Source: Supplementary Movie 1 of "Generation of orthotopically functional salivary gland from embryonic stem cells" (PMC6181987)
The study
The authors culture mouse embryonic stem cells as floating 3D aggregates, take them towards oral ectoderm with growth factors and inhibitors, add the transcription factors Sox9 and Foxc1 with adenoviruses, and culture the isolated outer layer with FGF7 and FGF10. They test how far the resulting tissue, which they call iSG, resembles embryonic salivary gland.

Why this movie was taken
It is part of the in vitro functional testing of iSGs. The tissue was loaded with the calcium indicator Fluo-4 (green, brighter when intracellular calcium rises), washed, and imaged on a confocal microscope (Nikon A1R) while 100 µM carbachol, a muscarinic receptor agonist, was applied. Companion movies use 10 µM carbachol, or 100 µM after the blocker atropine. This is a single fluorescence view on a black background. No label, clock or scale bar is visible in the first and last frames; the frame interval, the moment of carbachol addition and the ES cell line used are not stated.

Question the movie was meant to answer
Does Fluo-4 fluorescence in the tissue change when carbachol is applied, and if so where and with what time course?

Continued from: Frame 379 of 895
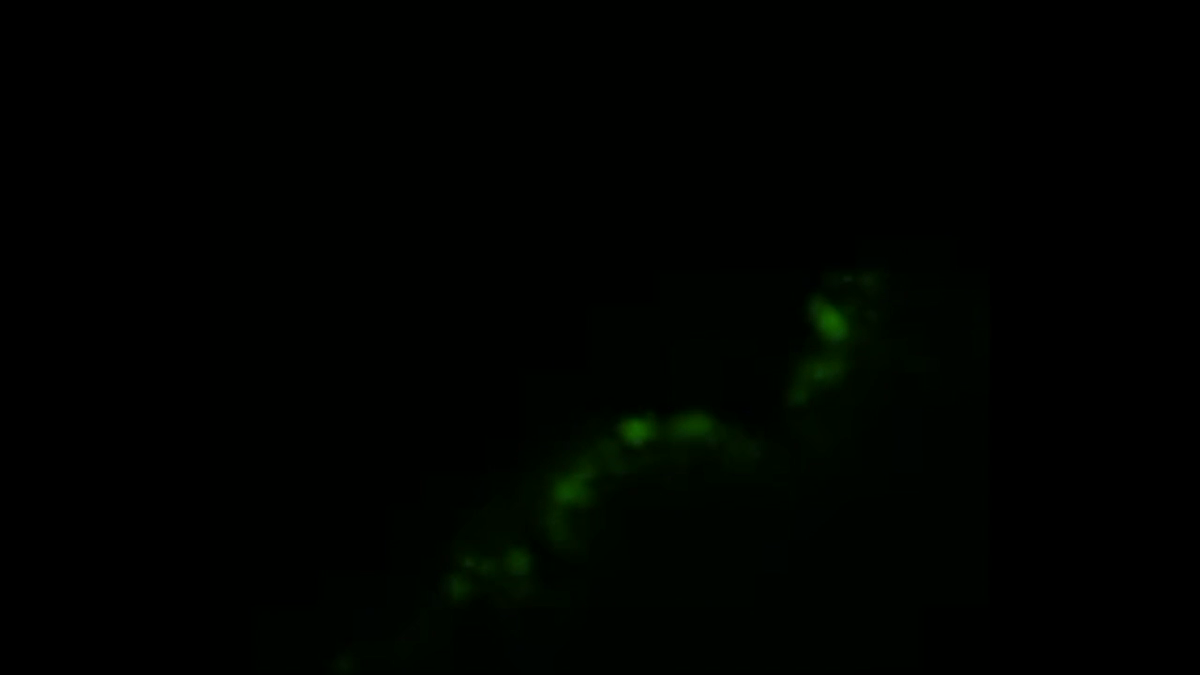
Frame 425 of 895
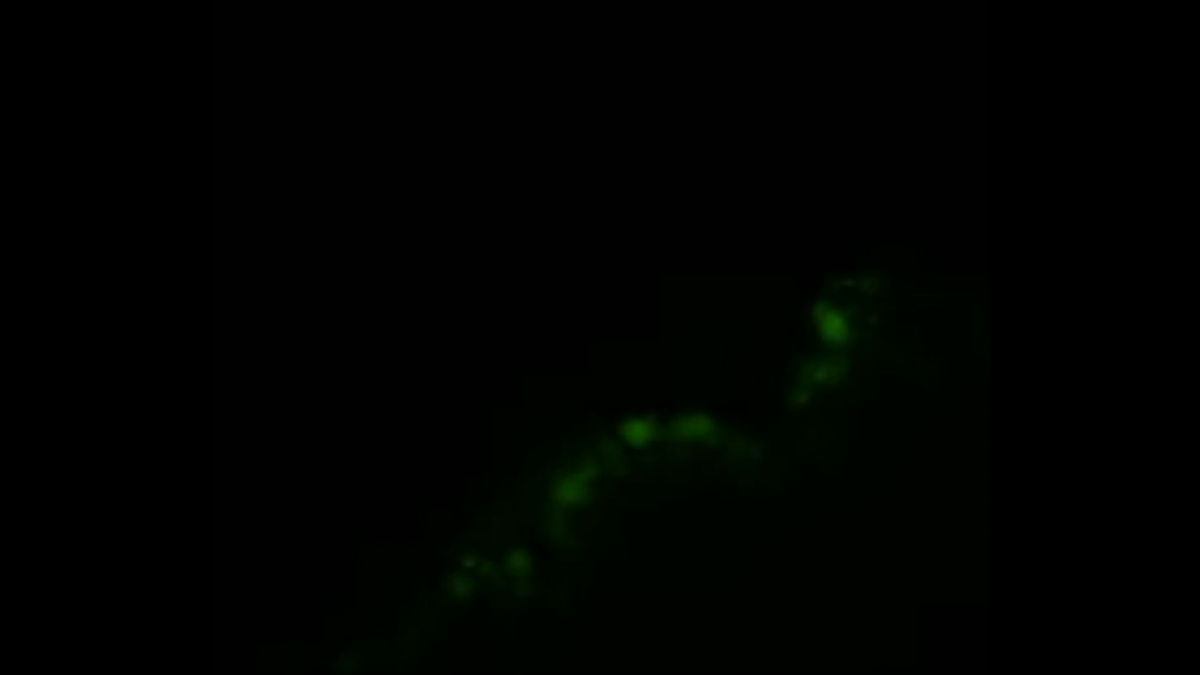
Cytosolic calcium keeps falling smoothly, in every responder. Over this longer stretch Fluo-4 drops until only about a third of the rise remains in the tissue. The lower arch cell, the elongated one below it and the round cell beyond the gap are lowest or dropping fast, while the brightest cell at the first-responding end and the first bright arch cell keep about half of theirs. No cell spikes, oscillates or drops abruptly, so pumps are more likely gaining on release and entry than the drive being switched off.

In the patch next to the brightest cell, the diffuse signal weakens while small points stand out. Dye held in organelles or granules would do this, because it need not follow cytosolic calcium; sharper focus on part of the patch could also contribute.

The first-responding end shifts slightly while the arch barely moves, so the tissue is probably still flexing. Focus loss may account for some of the unequal dimming, which cannot yet be assigned to differences in calcium clearance, but it would not lower the still cells of the arch as well.

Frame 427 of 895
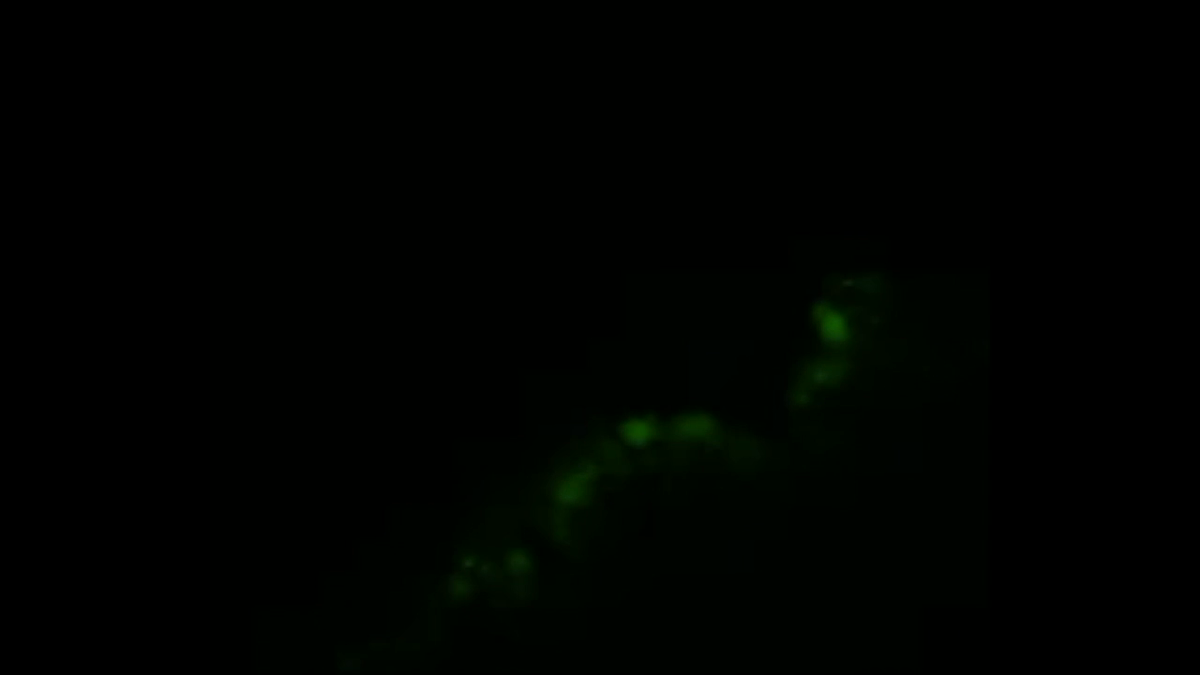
The cells are still holding calcium above rest, with no real change over these two frames. Fluo-4 stays nearly constant in the brightest cell at the first-responding end, the paired cells at the top of the arch and the lower arch cell, and no cell spikes or drops. The faintest cells, such as the elongated one below the lower arch and those around the round cell beyond the gap, soften or change outline together across the tissue, as in earlier compression refreshes, so this is not evidence of calcium leaving them.

The small points beside the brightest cell persist but look softer, so their earlier prominence is weaker evidence for dye held in organelles than I suggested. The slow fall in the stronger responders remains the better sign that pumps are gaining on release and entry, but this step is too short to test it.

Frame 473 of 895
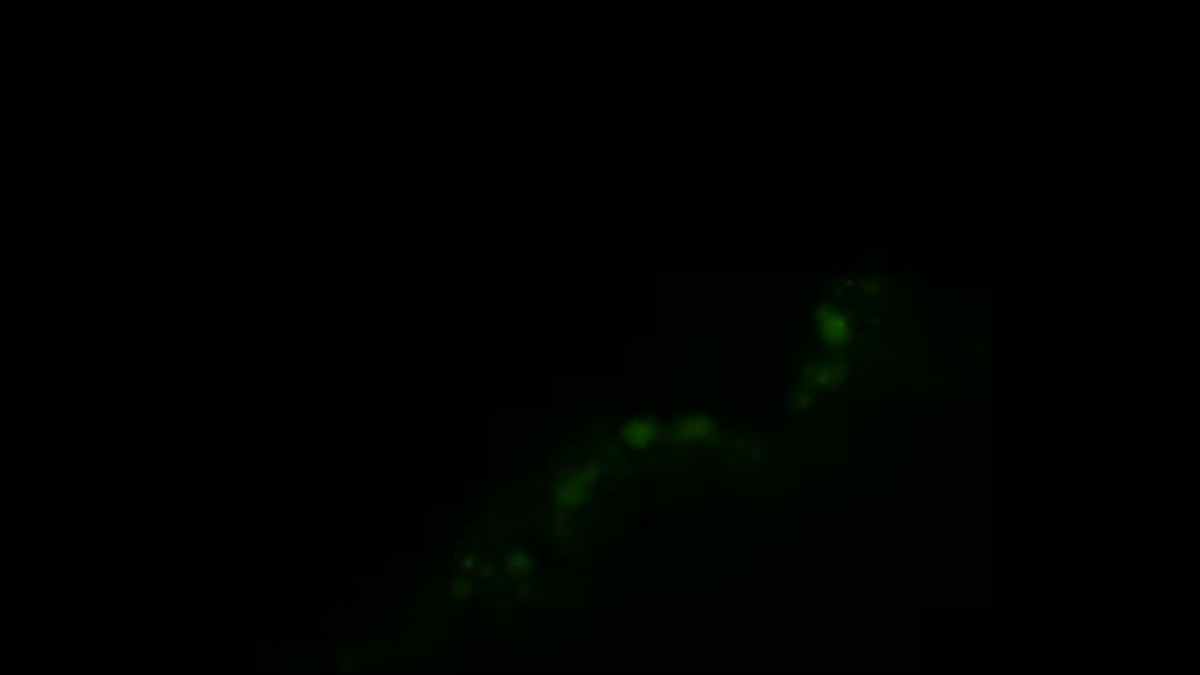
The cells are still clearing calcium, and the fall is shared across the tissue. Fluo-4 in the paired cells at the top of the arch, the lower arch cell, the brightest cell at the first-responding end and the round cell beyond the gap dims gradually, each losing roughly a third of what remained of its rise. No cell shows a step, spike or oscillation. About a fifth of the rise is left over the tissue as a whole, and somewhat more in the brightest cell and the first bright arch cell, so calcium has probably not yet returned to rest in the strong responders.

A smooth fall by a similar proportion everywhere fits pumps outpacing release and entry as stores run down or receptors desensitise. A slow dilution of carbachol in the bath could look similar, whereas removing it all at once should give a quicker drop. Bleaching can only be a small part: unstimulated cells kept their signal, while these lose about a third of their remaining rise within fewer than fifty frames. The tissue shifts only slightly, so focus loss could add some unevenness.

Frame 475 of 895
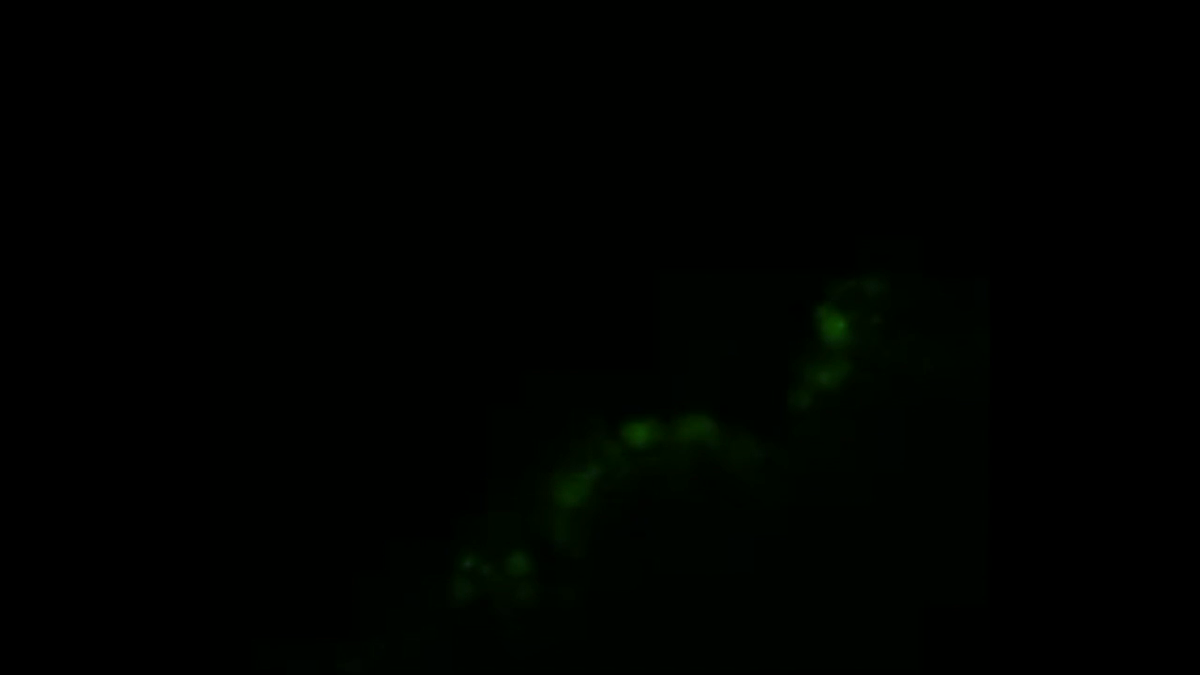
The cells are still holding calcium above rest, with no resolvable response over these two frames. Fluo-4 stays nearly constant in the brightest cell at the first-responding end, and the paired cells at the top of the arch and the lower arch cell look at most marginally dimmer and softer. Faint cells along the whole tissue change texture and outline at the same moment, and no cell spikes or drops, so this again fits a video compression refresh better than calcium leaving many cells together.

The round cell beyond the gap also looks slightly softer after the refresh, so its outline is a poor guide to its calcium. Pumps probably keep gaining on release and entry while some muscarinic drive remains, but only the longer stretches can test that.

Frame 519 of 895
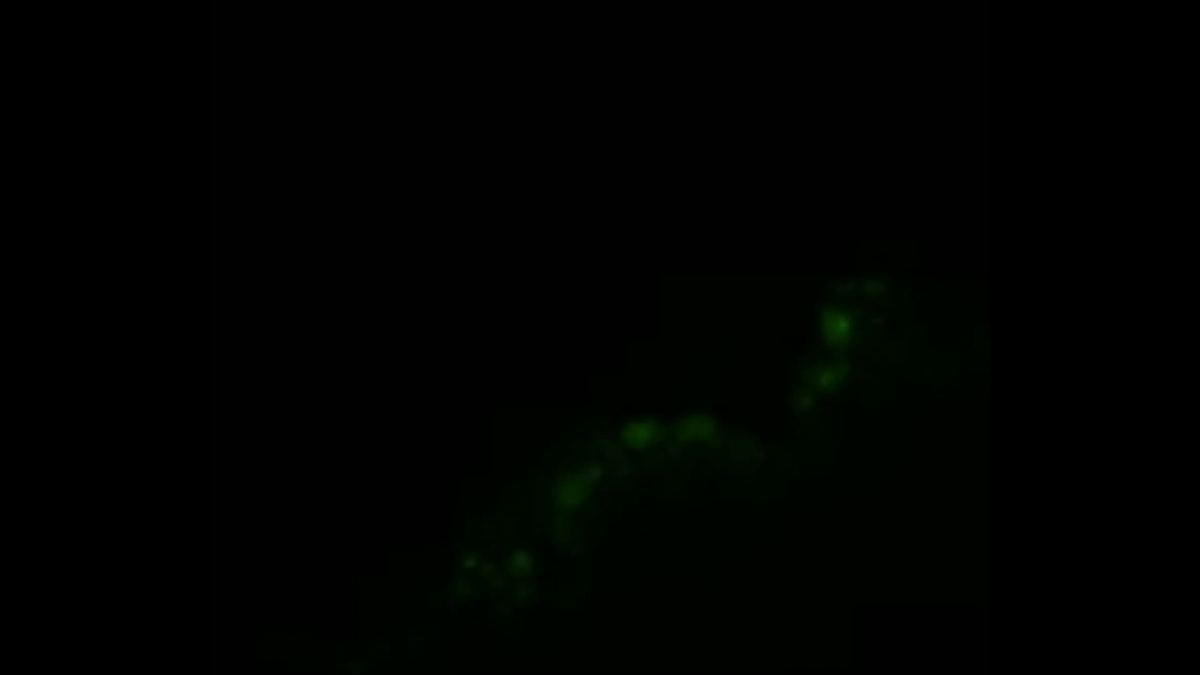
The cells are still bringing cytosolic calcium down, and the decline is now slowing as it nears rest. Only about a tenth of the original rise remains over the tissue as a whole, and up to a quarter in the brightest cell at the first-responding end and the first bright arch cell. The brightest cell's diffuse Fluo-4 signal weakens and one shoulder of its profile fades, while a small point near its edge stays lit. The lower arch cell, the paired cells at the top of the arch and the round cell beyond the gap all dim further. No cell spikes, oscillates or drops in a step.

Points that outlast the diffuse signal, here and in the neighbouring patch, again suggest dye held in organelles or granules. The point sits where the spot present before stimulation should be once tissue movement is allowed for, so a dye-rich structure in or over a responding cell now looks likely, despite my earlier doubt. This end also shifts slightly, so focus could explain the lost shoulder. Each step down is smaller than the one before, as expected when pumps clear a dwindling calcium supply.

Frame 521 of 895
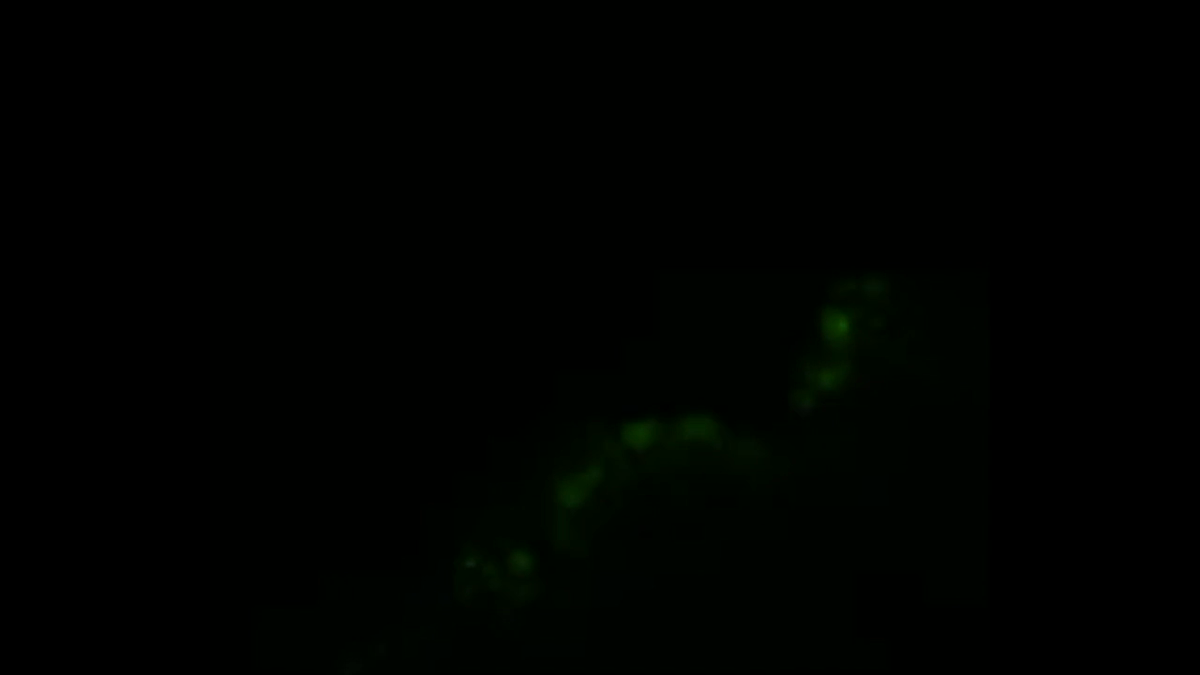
The cells are still holding calcium above rest, with no resolvable change over these two frames. Fluo-4 stays nearly constant in the brightest cell at the first-responding end, the paired cells at the top of the arch and the round cell beyond the gap, and no cell spikes or drops. The lower arch cell and its narrow extension look more evenly filled, while faint cells elsewhere change outline at the same moment. As in earlier compression refreshes, this is not evidence of calcium spreading within a cell.

The small point at the edge of the brightest cell survives the refresh, so it is probably a real dye-rich or calcium-rich structure. The point in the neighbouring patch softens again, leaving the case for dye held in organelles weaker there. Pumps slowly gaining on release and entry remains the likely trend, but neither it nor bleaching can be tested over so short a step.

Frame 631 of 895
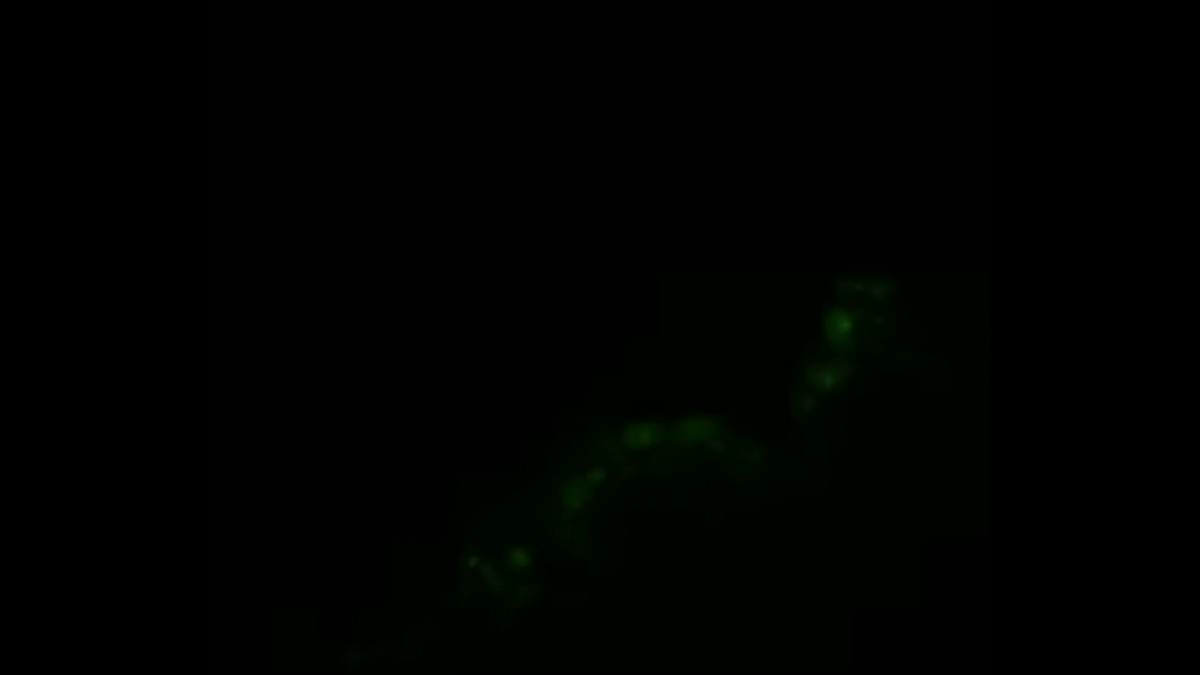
The cells have almost completed the fall in cytosolic calcium: Fluo-4 is within a few per cent of the rise from its level before carbachol in most of the tissue. The diffuse signal of the lower arch cell falls gradually without a step and the elongated cell below it is back at its resting signal. The paired cells at the top of the arch and the round cell beyond the gap also dim, keeping about a tenth of their rise or less. The brightest cell at the first-responding end loses diffuse signal while the point near its edge stays lit. No cell spikes or oscillates.

As the lower arch cell fades, what I called its narrow extension stands out as a separate small spot. A spot was already there before stimulation and it brightened with the response, so it is more likely a dye-rich structure in or over a neighbouring responding cell.

Pumps have therefore outrun release and entry across the tissue. If carbachol is still present, the receptors or the stores no longer sustain the signal; if it was diluted or washed away, the drive itself has gone. The movie does not mark which. Dye lost meanwhile could hide a small calcium excess.

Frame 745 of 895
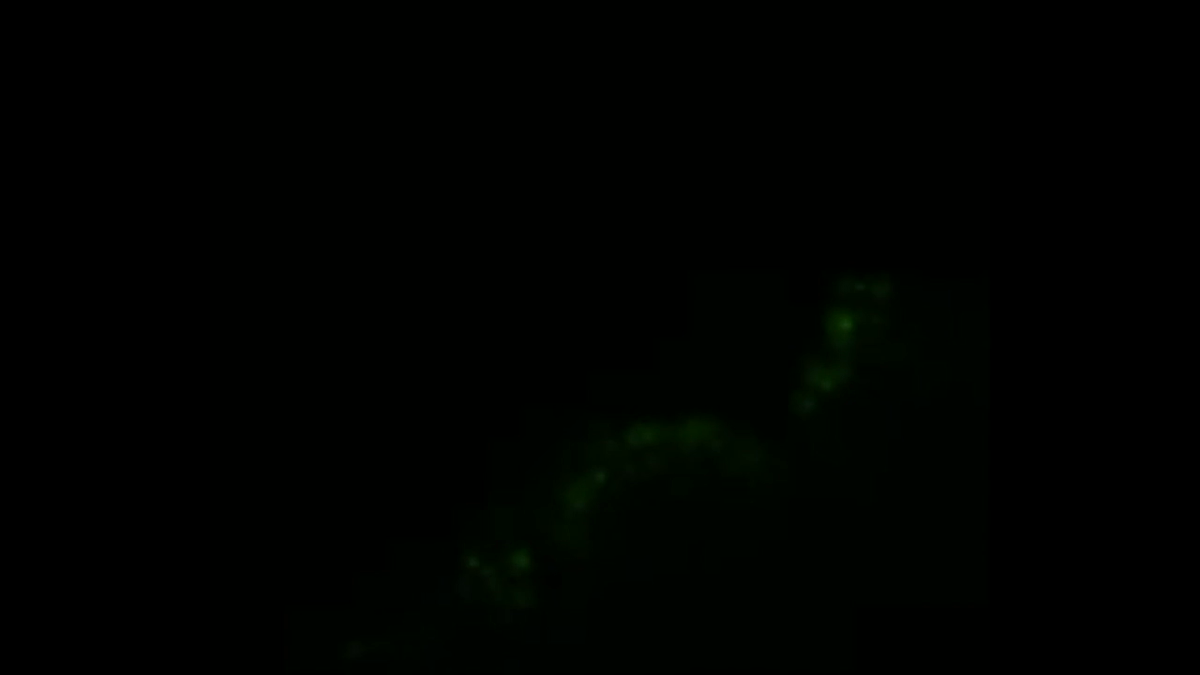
The cells have probably brought cytosolic calcium back to rest or very near it, with no second release. Fluo-4 eases by only a few per cent of the original rise, to about its level before stimulation along the arch, at the first-responding end and beyond the gap. The paired cells at the top of the arch fade last and become patchier. No cell spikes, oscillates or drops in a step, so no new store release follows the first one.

The small spot beside the lower arch cell and the point in the brightest cell outlast the diffuse signal around them, which again fits dye held in organelles or a dye-rich structure. The round cell beyond the gap stays visible, but it was visible at rest too, so this does not show lasting calcium. The arch shifts slightly while the first-responding end barely moves, so focus may add to the unevenness. Because some dye is probably lost by now, a signal equal to the old baseline could still hide slightly raised calcium.

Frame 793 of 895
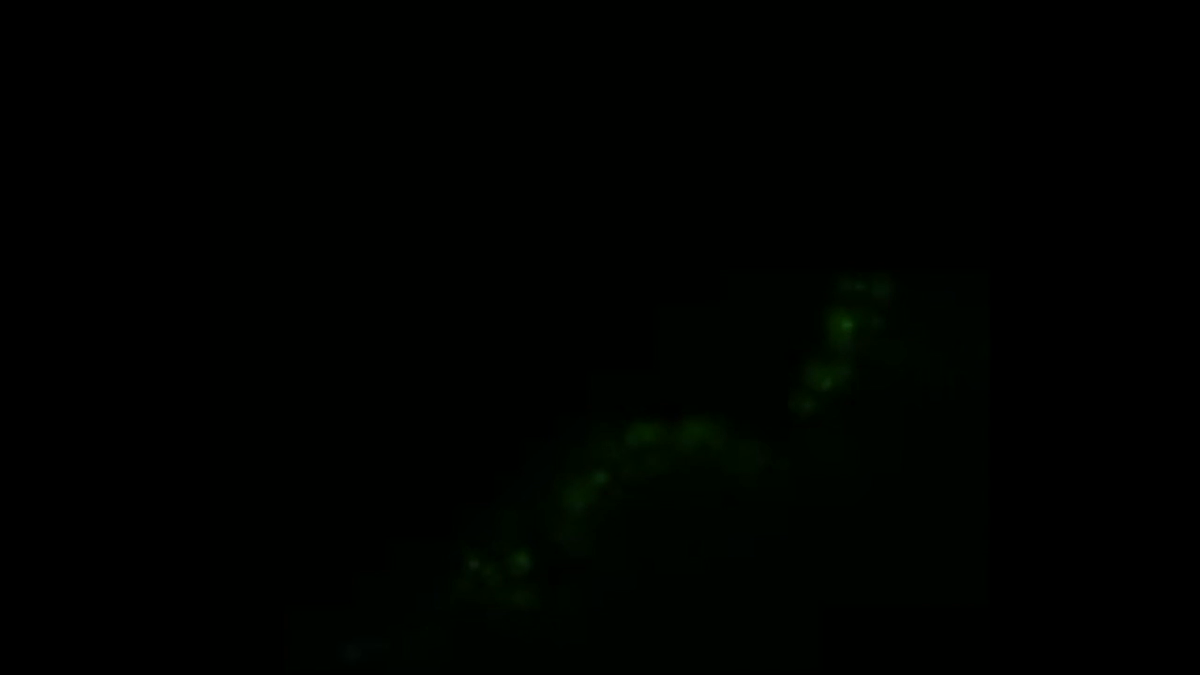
The cells are back near rest after the calcium response, with no further change and no second release. Fluo-4 in the lower arch cell, the paired cells at the top of the arch and the brightest cell at the first-responding end is level with the signal before carbachol, and no cell spikes, oscillates or drops in a step. Calcium supply and pumping are therefore probably balanced again at or close to the resting level. A single-wavelength dye that has partly faded cannot exclude a small residual elevation.

The round cell beyond the gap is now also at about its resting signal. The paired cells at the top of the arch look smooth again, so the patchiness I described was probably compression texture rather than calcium or dye becoming confined inside them. The small spot beside the lower arch cell and the point in the brightest cell persist, which still fits dye-rich structures that follow cytosolic calcium poorly.

